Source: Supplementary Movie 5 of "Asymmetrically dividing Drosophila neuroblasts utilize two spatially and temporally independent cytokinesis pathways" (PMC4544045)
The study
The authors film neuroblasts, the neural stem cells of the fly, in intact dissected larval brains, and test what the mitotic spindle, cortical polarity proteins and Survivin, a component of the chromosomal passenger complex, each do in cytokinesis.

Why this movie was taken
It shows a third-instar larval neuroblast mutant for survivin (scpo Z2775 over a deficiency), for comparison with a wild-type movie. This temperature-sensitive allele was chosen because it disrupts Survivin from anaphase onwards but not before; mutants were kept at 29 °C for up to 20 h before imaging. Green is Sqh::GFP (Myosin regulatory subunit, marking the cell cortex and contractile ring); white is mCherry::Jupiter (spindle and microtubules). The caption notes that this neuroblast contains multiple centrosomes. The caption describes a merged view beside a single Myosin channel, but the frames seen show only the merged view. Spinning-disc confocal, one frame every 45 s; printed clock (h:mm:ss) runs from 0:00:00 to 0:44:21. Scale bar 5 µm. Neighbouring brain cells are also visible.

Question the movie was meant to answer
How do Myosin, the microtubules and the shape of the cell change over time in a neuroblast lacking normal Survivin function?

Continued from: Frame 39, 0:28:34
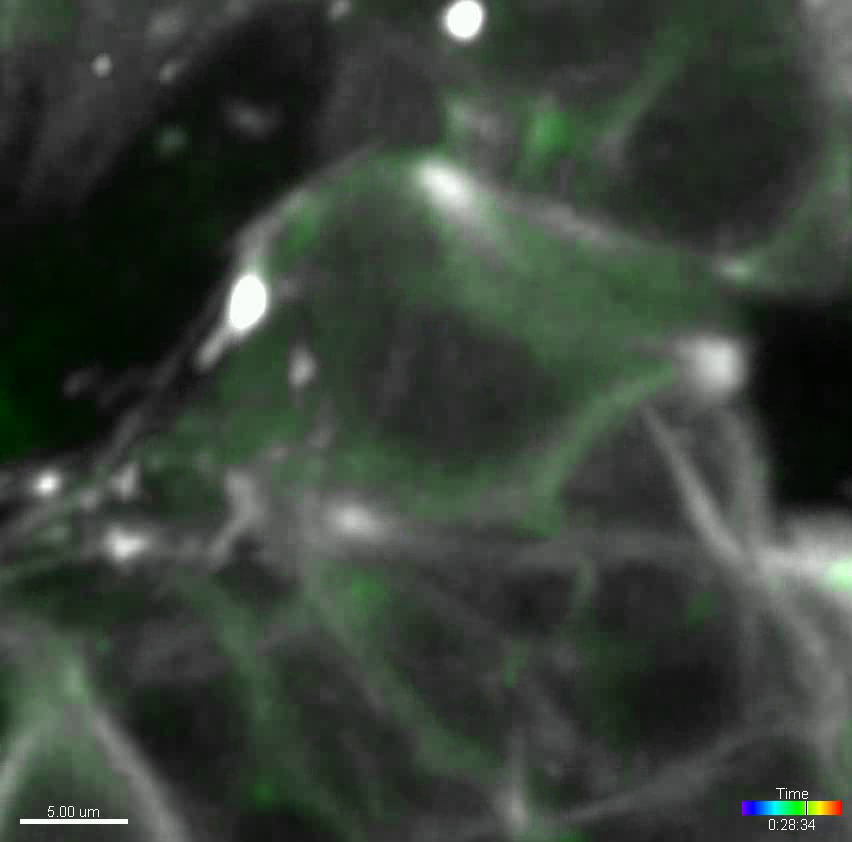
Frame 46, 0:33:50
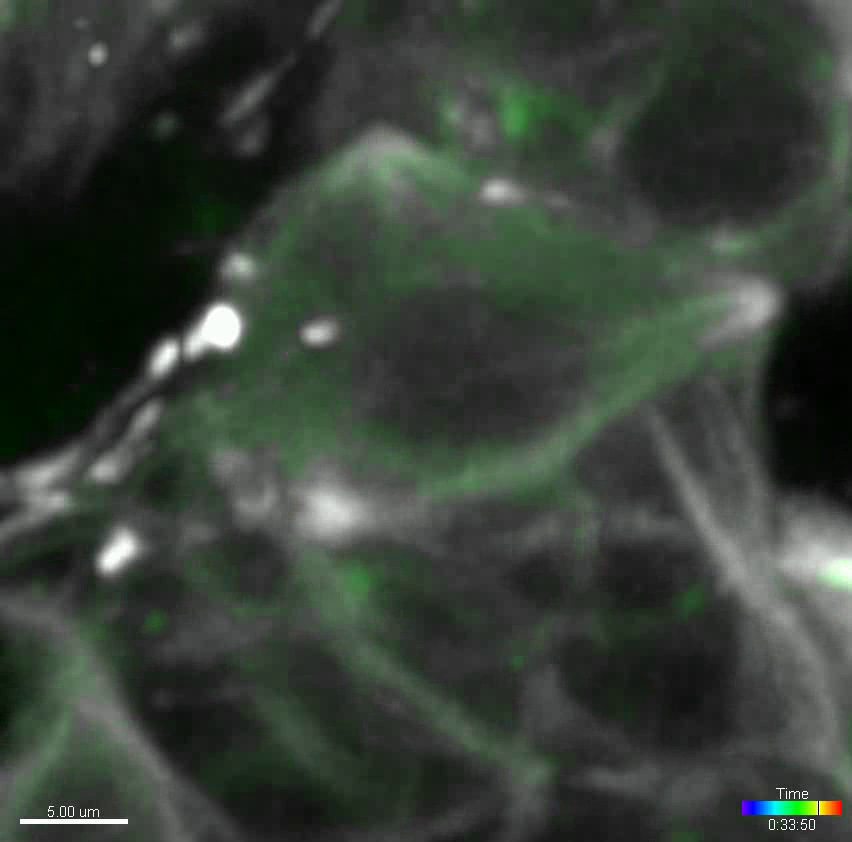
The neuroblast stays in its undivided, interphase-like state and keeps relaxing, with no new furrow or second attempt at division. The dark region, probably the nucleus or several abutting nuclei, grows from about 9 to 11 µm wide, consistent with nuclear swelling after mitotic exit. No partition crosses the cytoplasm around it.

The formerly folded flank loses its remaining kink and becomes a smooth curve, lined by a longer, clearer Myosin layer. This Myosin therefore probably supports general cortical tension rather than marking a persistent ring.

The outer aster slides about 3 µm along the cortex, mostly by 0:30:45, and dims into a broad, peaked cap with some Myosin, while the inner aster brightens; they remain about 16–17 µm apart. The lateral Jupiter focus moves outward just ahead of the cell's tip and stays outside the Myosin-positive cytoplasm. A microtubule band now runs along the flank between this focus and the inner aster, so the two may belong to a neighbouring cell lying under the neuroblast. The cell becomes angular as it pulls out toward these contacts.

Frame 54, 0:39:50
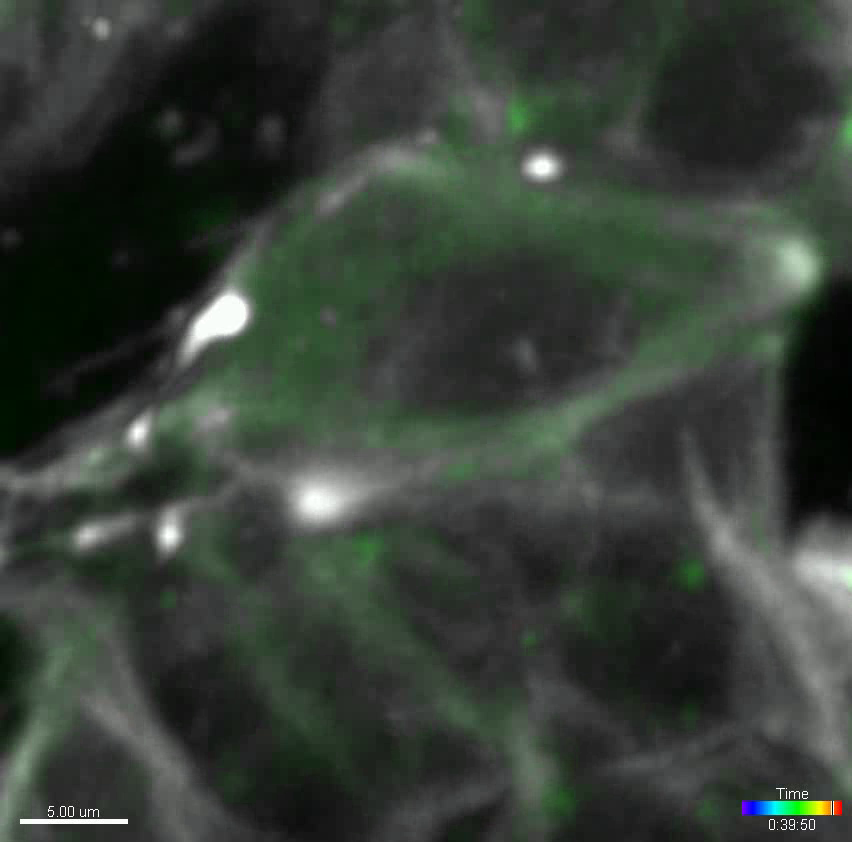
The neuroblast remains one undivided cell and continues to flatten as it settles into interphase. No furrow or partition forms. The probable nuclear region shifts about 2 µm toward the lateral tip and becomes more oval, roughly 13 µm long but no taller. Cell and nucleus are probably being reshaped together as the tip pulls outward and the outer peak flattens.

The outer aster loses its focus, leaving only a thin layer of Jupiter along the cortex; its microtubules have probably been lost or the centrosome has left focus. The inner aster becomes brighter and more compact, while the lateral focus keeps its inward fan and gains a Myosin signal, clear from about 0:37:35. That cap could be cortical Myosin at a contact under tension.

Myosin along the formerly folded flank dims modestly as the edge straightens, further evidence against a lasting ring. The inner aster still sits beyond the Myosin-rich edge, joined to the lateral focus by the microtubule band along the cell's underside, so both may belong to a neighbour.

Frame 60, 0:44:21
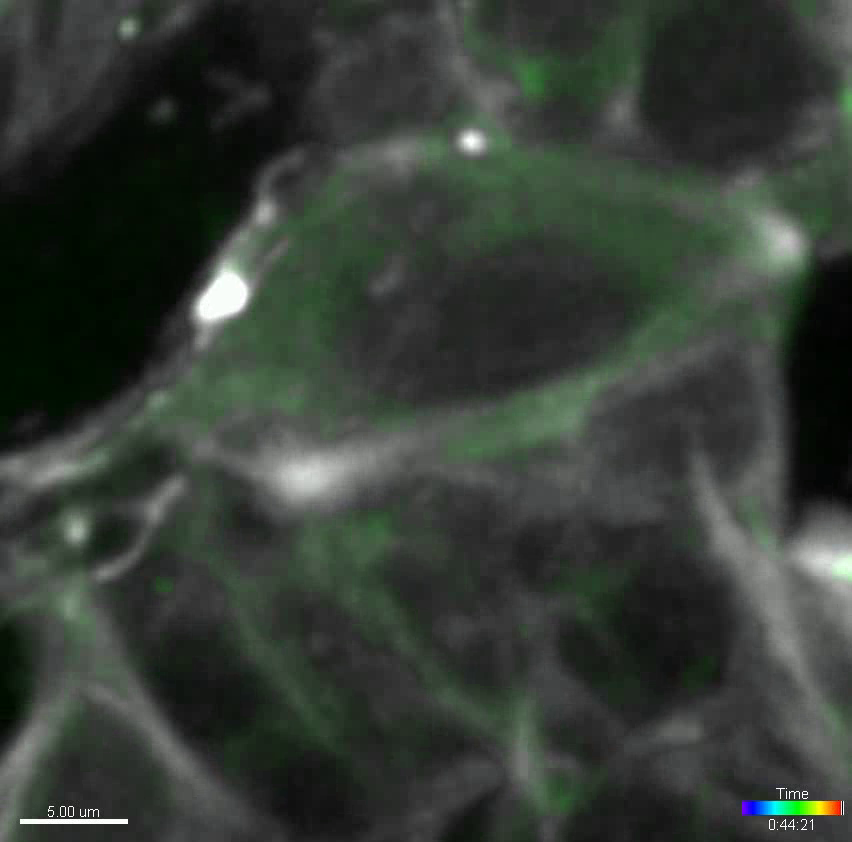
The neuroblast ends the movie as a single, undivided interphase-like cell, about 20 minutes after its furrow opened, with no sign of a second attempt at cytokinesis. The probable nuclear region stays undivided in this plane and holds its size, about 13 µm long, as the cell remains flattened between its neighbours, so nuclear growth has slowed or stopped.

Myosin becomes clearer in a broad patch on the formerly folded flank, so the dimming seen before did not last. With no indentation or matching band opposite, it is not a new ring. It lies beneath the microtubule band along the cell's underside, so it is either interphase cortical Myosin or a neighbour's. The Myosin cap at the lateral tip fades late in the interval.

The inner aster dims by about 15% from 0:42:06 and spreads into a tapered bundle along the cell's underside. It may be nucleating fewer microtubules or leaving focus; its ownership remains uncertain. Overall, Myosin recruitment, polar clearing and initial furrowing survived this Survivin defect, while focused, sustained constriction did not.

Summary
A neuroblast divides asymmetrically by clearing Myosin from its poles and focusing it into a ring, guided by cortical polarity and the central spindle. This oversized cell started with four asters (0:00:00), probably inherited from an earlier failed division. It separated its paired asters while one stayed at the outer cortex (by 0:09:01), then rounded up under an even Myosin layer (0:12:02).

From about 0:12:47 the cell elongated along one main axis, with the flanking asters no longer visible. Myosin thinned over the outer cortex from 0:13:32 and was nearly gone there by 0:14:17; the outer half expanded and the inner half narrowed. The waist reached about 6 µm by 0:15:47–0:16:32, then stalled near 7 µm while Myosin spread along the flanks without forming a compact ring and returned to the outer dome. The furrow widened from about 0:20 and was open by 0:24:48, as dark, probably nuclear, regions from the two halves joined. The cell then flattened into one interphase-like compartment (0:28:34), with no second attempt at division by 0:44:21.

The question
The movie answers partly. It clearly shows the sequence in this cell: even cortical Myosin and rounding (0:12:02), outer clearing and asymmetric expansion (0:15:02), flank Myosin with a stalled furrow (0:18:02), regression (0:21:03–0:24:48), and a single undivided cell (0:28:34–0:44:21). Microtubules went from several asters to an essentially bipolar array without a visible compact midzone, then lost their mitotic organisation. Early Myosin recruitment and polarised clearing therefore survived, while sustained constriction failed. In the study's wild-type movie, a much smaller cell with two centrosomes forms a focused ring and a dense midzone rod, and closes the furrow about 3 minutes after apical clearing. Its Aurora B knockdown movie shows the same broad flank Myosin, narrow cone and reopening as here, which supports loss of passenger-complex function as the cause. The cause is still not proven by this one cell: the Aurora B cell also has extra centrosomes, DNA and polarity proteins are unlabelled, and focus drift could hide midzone fibres.

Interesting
The cell went from four asters to one main axis by anaphase. It may cluster or inactivate extra poles, which would limit multipolar chromosome segregation. Confidence is moderate, because asters can leave focus. Volumetric imaging with centriole and histone markers, with and without the clustering kinesin Ncd, would test this.

One aster stayed near the outer cortex from before spindle assembly until after furrow regression, while its partner moved about 11 µm away before anaphase. Apical anchoring may persist despite extra centrosomes and failed division. Confidence in the asymmetry is high, but in its apical identity only moderate. Labelling aPKC or Bazooka and the daughter-centriole protein Centrobin, then depleting Pins, would test it.

Where the inner centrosome ended up is unclear. As the furrow opened, the Myosin-lined inner margin drew back past the inner aster, which then stayed just outside it, joined by a microtubule band to a second focus that had always lain beyond the flank. The regressing cell may have left a thin remnant behind, or these structures may be a neighbour's. Confidence is low in either reading. A membrane label with centriole markers, imaged in three dimensions through regression, would decide.

